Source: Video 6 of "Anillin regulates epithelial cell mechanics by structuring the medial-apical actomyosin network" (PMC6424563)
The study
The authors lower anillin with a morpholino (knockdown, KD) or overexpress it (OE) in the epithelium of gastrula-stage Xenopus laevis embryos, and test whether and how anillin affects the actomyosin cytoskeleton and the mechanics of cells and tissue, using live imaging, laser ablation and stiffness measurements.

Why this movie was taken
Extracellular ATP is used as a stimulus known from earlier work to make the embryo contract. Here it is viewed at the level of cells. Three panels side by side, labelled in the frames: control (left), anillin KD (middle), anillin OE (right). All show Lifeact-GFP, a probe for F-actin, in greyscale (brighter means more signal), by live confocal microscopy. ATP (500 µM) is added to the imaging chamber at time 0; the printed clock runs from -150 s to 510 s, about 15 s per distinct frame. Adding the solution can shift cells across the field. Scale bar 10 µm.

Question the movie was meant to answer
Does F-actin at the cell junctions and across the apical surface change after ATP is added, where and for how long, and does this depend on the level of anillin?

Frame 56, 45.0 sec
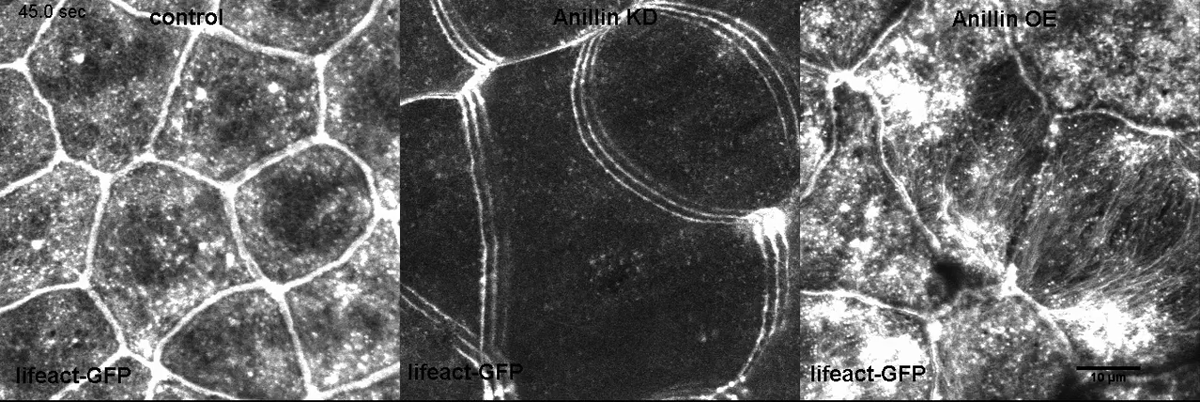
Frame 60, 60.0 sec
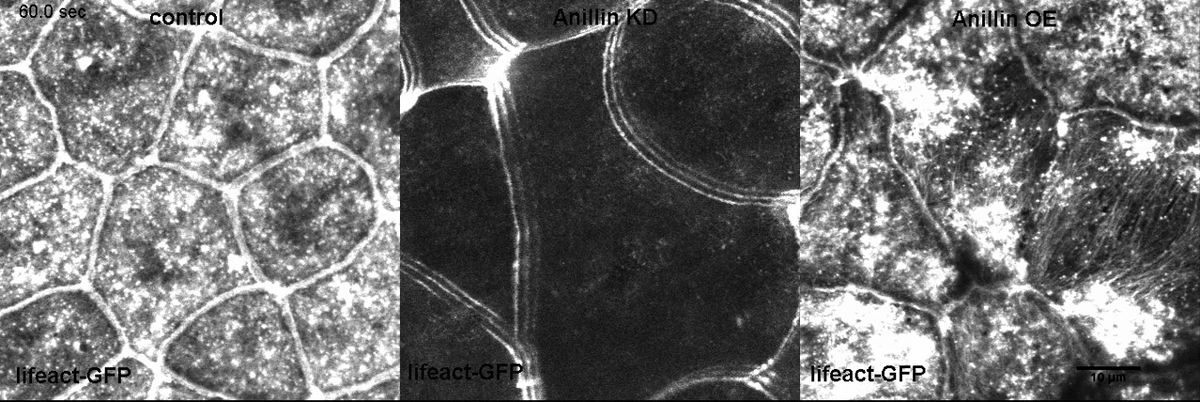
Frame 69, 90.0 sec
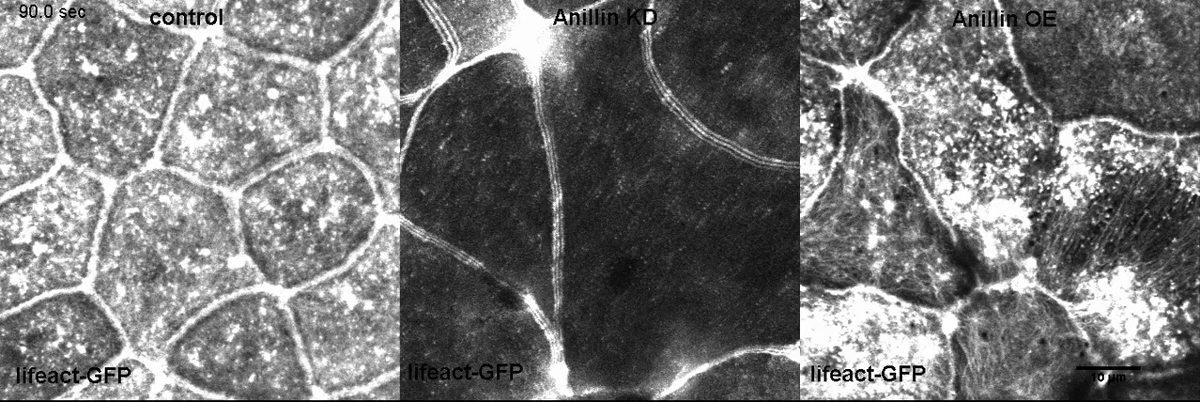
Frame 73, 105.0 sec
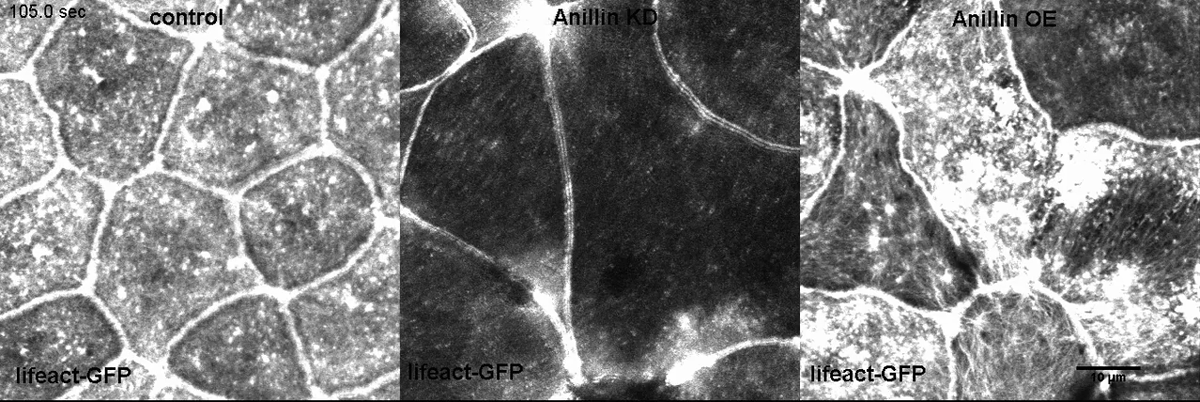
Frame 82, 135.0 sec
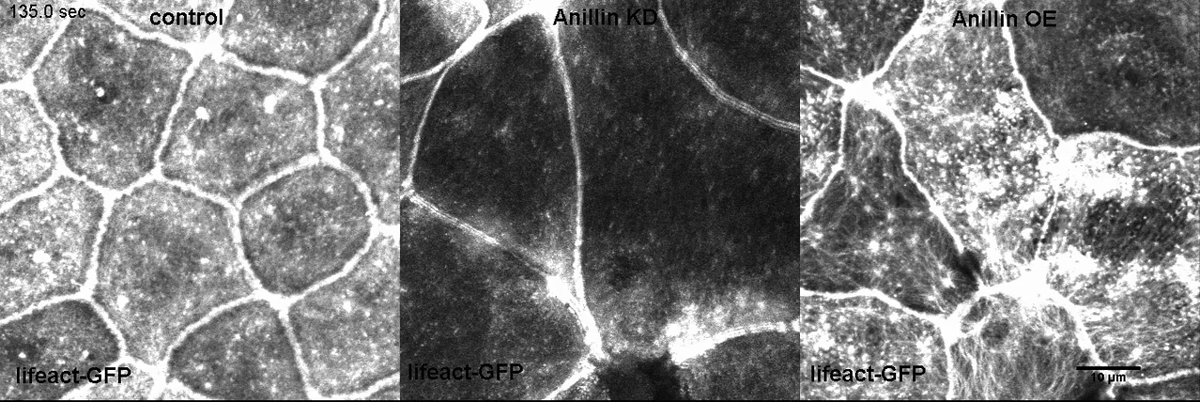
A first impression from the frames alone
Granular ATP-induced actin is excluded from the pre-bundled zone of the same cell, then invades it from the edges. Seen: at 45-60 s dense granular F-actin ignites at one corner of this cell and soon along its upper edge. The central zone of parallel bundles stays almost free of granules. From about 105 s it is a dark oval with sharp borders, which shrinks as granules encroach and is filled with discrete puncta by about 225-255 s. Cells without such an array fill much more broadly in one frame. Inference: ATP and calcium should reach the whole apex, so the delay suggests a local block. Aligned bundles may compete for actin, anillin or myosin, lack nucleators, or suppress RhoA-driven assembly. The slow filling would then be a front of conversion from bundled to granular cortex. Two states of apical cortex that exclude each other within one cell are not explained by the notes.

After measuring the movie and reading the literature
Actin surge fills one bundled cell edge-first, slowly
After ATP is added, one frog-embryo cell in the extra-anillin tissue fills with granular actin from its edges inward and its centre stays dark about three minutes longer than in control cells, but the surge began inside that cell's densest actin bundles, so dense bundles alone do not keep it out.

Extracellular ATP makes frog ectoderm contract and drives a burst of F-actin across the cell apex. The first reader saw this burst avoid, then invade, a zone of parallel bundles in one anillin-overexpressing cell, and proposed that bundles block it. The decisive tests, z-stacks and RhoA, calcium or myosin reporters, cannot be run on this movie.

The pattern is real in that cell, 1 of 3 bundle-rich cells in the field. Granules appear at 45 s at the lower junction and by 60-75 s along the upper edge, enclosing a dark oval. It shrinks from about 300 um2 at 60 s to 15 at 255 s, with both borders closing in.

The label 'pre-bundled zone' does not hold. The whole cell carries fibres, and the burst starts in the densest, best-aligned array: intensity 139 and coherence 0.49 beforehand, against 85 and about 0.2 in the future oval. Denser tiles fill earlier, not later (rho -0.50), and distance from the junction is the strongest predictor (+0.54). The neighbouring bundled cell also lights its dense corners first, although distance predicts nothing there.

Edge-first filling needs no bundles. Between 15 and 45 s the edge gains more than the centre in 5 of 6 control cells, one going the other way. The authors plot this order, and their Figure 4D shows the oval without comment.

One measurement favours the first reader. The centres of 3 sparse cells in the field respond at 45 s, and those of the 3 bundled cells at 60, 90 and 270 s. Control centres respond at 45-60 s. So bundle-rich or high-anillin cells may be slower as whole cells, but only one is strikingly so, and two of the three are close to controls. Anillin dose is not labelled here.

Focus remains a concern. Junctions dim at 45-75 s and recover by 105 s, and tripled junctions in the moving knockdown panel suggest about three slices per frame. Sharp fibres in the oval at 60-90 s argue against simple defocus; doming is not excluded.

F-actin-linked feedback on Rho is known in frog and starfish cortex, but local density here points the other way. Video 5 has ATP but no cell detail; Videos 3 and 7 have no ATP. What is left is one slow cell in one embryo: a modest variant of a published edge-to-centre surge, cause untested.

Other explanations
1. Bundles locally block the surge, about 8%; a weaker, whole-cell version (bundle-rich or high-anillin cells respond more slowly at the centre), about 17%. For: centres of 3 bundled cells cross at 60, 90, 270 s against 45 s in 3 of 3 sparse cells; fibres remain visible in the dark zone and coherence falls from 0.34 (60-75 s) to 0.14-0.19 (180-255 s) as it fills, which fits conversion or mere overlay. In the neighbour, intensity correlates negatively with net change at 90 s (-0.49), though dense areas there were early, saturated and already falling. Against the local version: ignition in the densest arrays in 2 of 2 cells tiled; denser tiles fill earlier in the right cell. The cells carry no anillin label here, so dose and bundles cannot be separated.
2. Focus or doming as main cause, about 13%; likely contributing at 45-75 s. For: OE junctions look dim and broad and a corner goes black at 45-75 s, recovering at 90-105 s; controls dim too. Tripled junctions in the moving KD panel suggest about three slices per frame (inference; not found in the Methods passages read). Against: sharp fibres within the oval at 60-90 s, and the oval outlasts recovery of sharp junctions.
3. Contraction pulls actin out of the centre towards the corners, about 7%. For: ROI falls from 81-88 (15-30 s) to 50-58 (45-90 s), while a bright mass builds at the lower vertex. Against: the ROI was already 53-69 at -15 to 0 s.

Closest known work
Nearest: PMC6424563 (source paper, opened): same edge-to-centre ATP surge in controls, and anillin moving from junctions to centre under Shroom3. Left as new: the roughly three-minute lag and sharp border in one OE cell.
PMC12516192 (opened in part): ATP contracts Xenopus ectoderm via P2Y2 and triggers F-actin assembly; passages read contain nothing on bundles.
PMC9206115 (opened in part): F-actin with RGA-3/4 as delayed negative feedback on Rho in frog and starfish cortex; closest mechanism for F-actin suppressing a surge, but waves without ATP or pre-bundled arrays.
PMC10918254 (opened in part): wound-triggered calcium and F-actin waves in Xenopus; nothing on bundles in passages read.
PMC12013513 (abstract only, not opened): anillin limits RhoA effector binding in C. elegans; a possible reason for slowing.

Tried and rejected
Global phase-correlation drifts between 15 and 75 s because content changes, so shifts were read by eye from vertices, tested to +/-10 px at 60 s; after 90 s they are interpolated and one rigid shift is used for all six cells. Junction peak as focus gauge: saturated (254-255) throughout. Ridge score carries no signal in the right cell. Fixed square ROIs in controls replaced by segmented centre/edge zones. Upper-right cell as a 'one-frame' filler: it jumps 49 to 120 but is cut by the frame and decays to 72 by 105 s. The 1.3x criterion penalises bright cells, so the 60 s of the bottom bundled cell (already 1.26x at 45 s) is hardly a delay. The onset comparison reversed part of my first reading: sparse cells do fill earlier.

